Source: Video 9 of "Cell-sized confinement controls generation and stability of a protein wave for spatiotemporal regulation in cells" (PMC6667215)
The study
The authors enclose purified E. coli Min proteins and ATP in cell-sized water-in-oil droplets covered with E. coli polar lipid, and ask how full confinement in a small space affects the distribution of the proteins over time. There are no living cells.

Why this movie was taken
It follows the early period in one small droplet. Green is sfGFP-MinD; red, where visible, should be MinE-mCherry, so overlap looks yellow (the caption names only MinD; the red channel is inferred from the paper's other figures). The standard mix is 1 µM of each protein with 2.5 mM ATP; a crowding protein (BSA) is probably present, but the caption does not give the mix. The droplet edge is the lipid membrane and the interior is the solution. Single panel, fluorescence microscopy. The printed clock runs from 00:00 to 30:00, read as min:s, so about 10 s per distinct frame; many frames are repeats. Scale bar 10 µm.

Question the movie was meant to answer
How is the Min protein signal distributed between the droplet's edge and interior, and around the edge, and does this change over the first 30 min?

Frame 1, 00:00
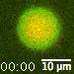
MinD is an ATPase that dimerises when it binds ATP and inserts its amphipathic helices into lipid. Bound MinD recruits more MinD as well as MinE, and MinE stimulates ATP hydrolysis, which releases both proteins back into solution, where MinD must exchange ADP for ATP before it can bind again. In E. coli this cycle drives pole-to-pole oscillation that keeps the division site at midcell. Here the same reaction is sealed in a lipid-lined droplet about 14 µm across, more than ten times wider than a cell. No protein can enter or leave, so whatever binds the membrane depletes the lumen. The experiment asks whether the proteins stay mixed, move together on and off the whole membrane, or break symmetry into a polar patch or wave.

At the start, sfGFP-MinD fills the lumen and extends to the edge, while the second signal, presumably MinE-mCherry, is strongest in the interior. The MinD-dominated periphery suggests that some MinD is already on the membrane with relatively little MinE, but blur and the coarse colour resolution of the video could exaggerate this rim. MinD surrounds the droplet without a clear pole, so the system looks roughly symmetric. One frame cannot show whether this is a resting state or one phase of an oscillation.

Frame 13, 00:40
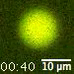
MinD leaves the membrane all around the droplet and collects in the lumen, so the rim at the start was probably one phase of the cycle and not a resting state. The MinD-rich periphery persists at 00:10, is largely gone by 00:20, and by 00:30 MinD is bright in the interior and fades toward the edge, where it remains at 00:40. Loss at the edge paired with gain inside fits transfer within a sealed pool better than bleaching. A focus shift could mimic part of it.

The likely cause is MinE triggering ATP hydrolysis in membrane-bound MinD faster than MinD rebinds. Freed protein should diffuse across a 14 µm droplet within seconds, so the lumen would fill almost as fast as the membrane empties. That mixing could also keep release nearly synchronous, since no pole clearly empties first. If this is a whole-droplet pulse, MinD should return to the membrane once enough has exchanged ADP for ATP; no return is visible yet.

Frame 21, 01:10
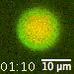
MinD returns to the membrane around the whole droplet, the rebinding expected of a whole-droplet pulse. It is still mostly in the lumen at 00:50, but a MinD-rich rim has formed by 01:00 and sharpens by 01:10. As the rim gains MinD, the lumen loses it and becomes relatively MinE-rich, as expected when a sealed pool is drawn down. This reversal argues against bleaching or one-way focus drift as the cause of the earlier loss.

Luminal MinD has probably exchanged ADP for ATP, and cooperative binding would explain why the rim forms within about 10 s after a lumen-filled phase of some 30 s. Rebinding starts unevenly: at 01:00 one side gains about four times as much MinD as the least-bound part of the edge, although every part gains some, so this is a biased start and not a pole. The MinE signal at the edge climbs more slowly and is still rising at 01:10, as expected if MinE needs bound MinD to dock on. MinD can therefore build up before MinE triggers release. Release and return are about 40 s apart, but one of each does not yet fix a period.

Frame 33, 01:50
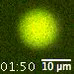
MinD lets go of the membrane a second time, again all around the droplet, so the Min reaction is cycling as a whole-droplet pulse. The MinD rim holds through 01:20, while the lumen stays relatively MinE-rich. By 01:30 the rim is weaker and the lumen is regaining MinD, and by 01:40 the rim is gone and MinD fills the interior, where it remains at 01:50.

Slow weakening followed by collapse within about 10 s suggests that MinE must build up on bound MinD before hydrolysis outruns rebinding. The MinE signal at the edge fits this: it is faint and blurred, but it keeps rising until 01:30 while rim MinD is already falling. MinE in the lumen drops over the same time, as expected if it is moving to the membrane. Each release then leaves more MinE per remaining MinD, which would speed up the rest.

The two releases, near 00:20 and 01:40, put the period at about 80 s, with roughly equal membrane and lumen phases. The stronger side seen at 01:00 evened out and did not develop into a pole.

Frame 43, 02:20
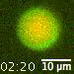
MinD rebinds the membrane around the whole droplet a second time, so binding now recurs as well as release. MinD stays in the lumen through 02:00 and mostly so at 02:10. By 02:20 it forms a rim all round, leaving the lumen relatively MinE-rich. The two returns, near 01:00 and 02:20, are about 80 s apart, matching the spacing of the two releases and supporting that period.

A lumen phase of 30 to 40 s followed by rebinding within about 10 s suggests a threshold: sparse MinD is probably removed by MinE until cooperative recruitment outruns it. MinD must also exchange ADP for ATP during this wait, but a model that leaves out the finite exchange time still oscillates (PMC3854456), so exchange alone need not be the timer.

The new rim is again stronger along one side, but a different part of the edge from the side favoured at 01:00. Binding probably starts locally and then fills in. With MinD present all around, this is not a pole, and 10 s sampling cannot show whether binding spread from that side.

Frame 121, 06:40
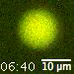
The Min reaction still pulses between membrane and lumen after more than six minutes, but MinD now rebinds less evenly, and the favoured side alternates. MinD fills the lumen at 04:20, 05:30 and 06:40, with a complete rim at 04:50 and 06:10. Returns near 03:30, 04:40 and 05:50 put the period at about 70 s, slightly shorter than the earlier 80 s given the coarse sampling. Both phases remain strong, so neither ATP nor active protein seems to be running short: if each 1 µM MinD spent one ATP per pulse, 2.5 mM would last for many hours.

Binding starts stronger on one side at 03:30, on the roughly opposite side at 04:40, and back on the first at 05:50, when the far side has almost no bound MinD. By 06:10 MinD surrounds the droplet but stays denser where it started, so binding probably begins locally and grows by recruitment. The start at 02:20 fits the same alternation. Alternating starts argue against a fixed sticky patch of lipid and suggest that each pulse disfavours the side bound first in the last one. Release still empties the whole edge, so no lasting pole has formed. This looks like early symmetry breaking, though the first biases are small.

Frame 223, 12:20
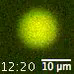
The Min reaction has broken symmetry: MinD now binds one side of the membrane per pulse and switches sides, a pole-to-pole oscillation like that in E. coli. This begins at about 07:00, when MinD favours one side; it takes the opposite side at 08:10, the first again at 09:20, the opposite at 10:20 and the first at 11:30. Between crescents MinD returns to the lumen, as at 10:00 to 10:10, 11:10 and 12:20. This is side-switching and not a travelling wave, because each crescent empties before the opposite one appears and does not move along the edge.

Lumen phases still recur every 70 s or so, making a full two-sided cycle 130 to 140 s. On each side MinD peaks almost at once and then thins, while the MinE signal there keeps rising, so MinE per bound MinD climbs until release. Lingering MinE could block rebinding on the side just emptied, but the MinE signal there falls to background at about the time the opposite crescent starts, so any remnant is below what this video resolves. The memory could also lie in the lumen: in reconstituted chambers about 15 µm deep, facing membranes can alternate through gradients in the solution between them (PMC8175580). Five alternations in a row make chance or a fixed lipid patch unlikely.

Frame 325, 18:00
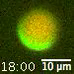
The Min reaction stops switching sides and keeps a MinD patch on the membrane, which then starts to move around the edge like a travelling wave. Side-switching continues at first, with crescents on alternate sides at 12:40, 13:40, 14:50 and 15:50 and MinD filling the lumen in between, last at 15:40. After 15:50 MinD always holds part of the membrane. The patch shrinks by 16:40, with only a partial return of MinD to the lumen, and regrows on the same side by 17:10 when a switch was due. It then moves along the edge through 17:30 and 17:40, and by 18:00 its centre is about a quarter of the circumference further on.

MinD probably binds ahead of the patch while MinE, concentrated toward its rear, triggers release; recent MinE there would block rebinding and set the direction. Blocking by MinE left on the membrane has been proposed for pole-to-pole oscillation, but some oscillation survives without MinE's membrane-binding segment (PMC5473585), so it may not be the whole cause. Freed MinD now feeds the advancing front through the lumen instead of waiting for the whole edge to clear. The patch still swells about every minute, perhaps a remnant of the earlier pulse. Droplet rotation could mimic the movement but not the swelling, and a full circuit is not yet shown.

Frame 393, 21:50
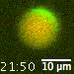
The Min reaction has settled into a rotating wave: one MinD patch travels clockwise around the membrane and completes the full circuit missing at 18:00 by about 20:30. A second lap is nearly done by 21:50. The patch never empties into the lumen or reverses. Each lap takes 150 to 160 s, which means roughly 0.3 µm/s around this droplet.

That lap time is close to the earlier two-sided cycle of 130 to 140 s, so the same binding and release chemistry probably sets the pace. The match also makes droplet rotation unlikely, though not excluded. MinD release at the rear now roughly balances binding at the front, so the lumen stays relatively MinE-rich with only small changes. The crescent spans about a quarter to a third of the edge and is somewhat narrower at about 19:10, when the lumen gains no MinD. A patch path tilted out of the focal plane could explain that better than release.

The MinE signal is highest about 10° behind the MinD peak, so the rear carries more MinE per MinD than the front. This is the arrangement expected if MinE drives release at the rear and keeps the direction constant. The offset equals only about 5 s of travel, less than one sampling step, so it is suggestive and not firm.

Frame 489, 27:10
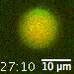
The Min reaction keeps its rotating wave, with the MinD crescent still running clockwise around the membrane, but the wave slows and becomes less even. MinD moves from the right edge at 24:50 through the bottom at 25:40 and the left at 26:10 to the top at 27:10. Three quarters of a lap in about 140 s fits a lap of 165 to 180 s, against about 155 s at 21:50.

The crescent also thins from 26:50 and is short and faint by 27:10, while the lumen becomes relatively richer in MinD. That pairing suggests that MinE-driven release outran binding at the front, so some whole-droplet pulsing remains beneath the wave. Not all of the thinning need be release: at 24:20, in the same part of the edge, the crescent was weaker with no MinD gain in the lumen, as if the patch passed partly out of focus there. Both effects may add up at 27:10. The unchanged direction still fits a rear that resists rebinding, and the strong crescent earlier in this lap argues against ATP exhaustion.

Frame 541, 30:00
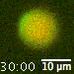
The Min reaction ends the movie as a rotating wave that still pulses. The MinD crescent runs clockwise from the top at 27:10 through the right, bottom and left to the upper left at 30:00, a lap of about 200 s, confirming the slowing.

MinD is densest on the right edge at 28:00 and the left at 29:30, and sparser at 27:10, 28:30 and 30:00. The lumen is relatively MinE-rich when the crescent is strong and regains MinD when it weakens, so the weakening at 27:10 was part of a recurring exchange, not a brief lapse. These 80 to 90 s swings are close to the early pulse period. The patch lingers on the two sides and crosses faster between them, which suggests that side-switching survives within the rotation.

The crescent regrows without reversing, so the membrane probably keeps a directional memory, perhaps lingering MinE. Over 30 min, one sealed mix has gone from whole-edge pulses to side-switching to rotation, without new protein or ATP.

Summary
MinD binds the membrane with ATP and recruits more MinD and MinE; MinE then triggers hydrolysis and release. In this sealed droplet, MinD gained by the membrane is lost from the lumen, so the two sites exchange one pool. The movie shows three regimes.

Until about 06:40, MinD pulsed between the lumen and the whole edge every 70 to 80 s. Each return started stronger on one side, and from 02:20 that side alternated, a bias that grew until 05:50.

From about 07:00 to 15:40, MinD bound one side per pulse and switched sides, with a two-sided cycle of 130 to 140 s and MinD back in the lumen between crescents.

From 15:50, MinD always held part of the membrane. After about 17:20 the patch rotated clockwise, with laps lengthening from about 150 to 190 s, and it swelled and thinned strongly again at the end. MinE joined the membrane later than MinD in the pulses and crescents, so MinE per bound MinD rose before each release. In the rotating patch MinE sat slightly toward the rear, near the limit of the sampling.

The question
MinD is not fixed at either site: it alternates between lumen and edge, and its pattern around the edge changes from symmetric to one-sided to rotating. The movie answers this clearly for MinD in this droplet. Lumen filling at 00:30, 01:50 and 06:40 against rims at 01:10 and 02:20 shows whole-edge pulsing. Opposite crescents at 07:00 and 08:10, and at 10:30 and 11:30 with a lumen phase at 11:10, show side-switching. The laps after 18:00 and the crescent at 30:00 show rotation. For MinE the answer is partial: its channel is inferred, although this is the labelling used in the published droplet protocol (PMC7842281), and its edge signal is weak and blurred. One focal plane of one droplet cannot establish the three-dimensional path or how general the sequence is. A later paper using such droplets describes the same order, pulsing, then standing, then travelling wave (PMC9177070).

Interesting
1. Side-switching grows out of the pulses. Starting sides already alternate while the whole edge still fills, and lumen phases keep recurring every 70 s or so after 07:00. One release cycle may persist while a bias against the last side strengthens. I am confident of the timing, less of the mechanism: the bias could sit on the membrane as MinE or in gradients in the lumen. Many droplets imaged every 1 to 2 s in both channels would test it.

2. MinD held one side from 15:50 to about 17:20, across a moment when a switch was due, just before rotation. Release at 16:40 was incomplete and may have left a patch that became the wave. This is one event, so confidence is low. Three-dimensional imaging could exclude a tilting oscillation axis, and locally bleaching membrane MinD would show whether the patch was retained or rebuilt.

3. Rotation slows by about a quarter over four passes. ADP build-up, loss of active MinE or light damage could contribute, and both signals fade over the movie. Strong crescents argue against ATP exhaustion, as does a report that such waves last at least 10 h (PMC7842281). The slowing is likely real, its cause unknown. ATP regeneration, added ADP, varied MinE and reduced illumination would separate these.

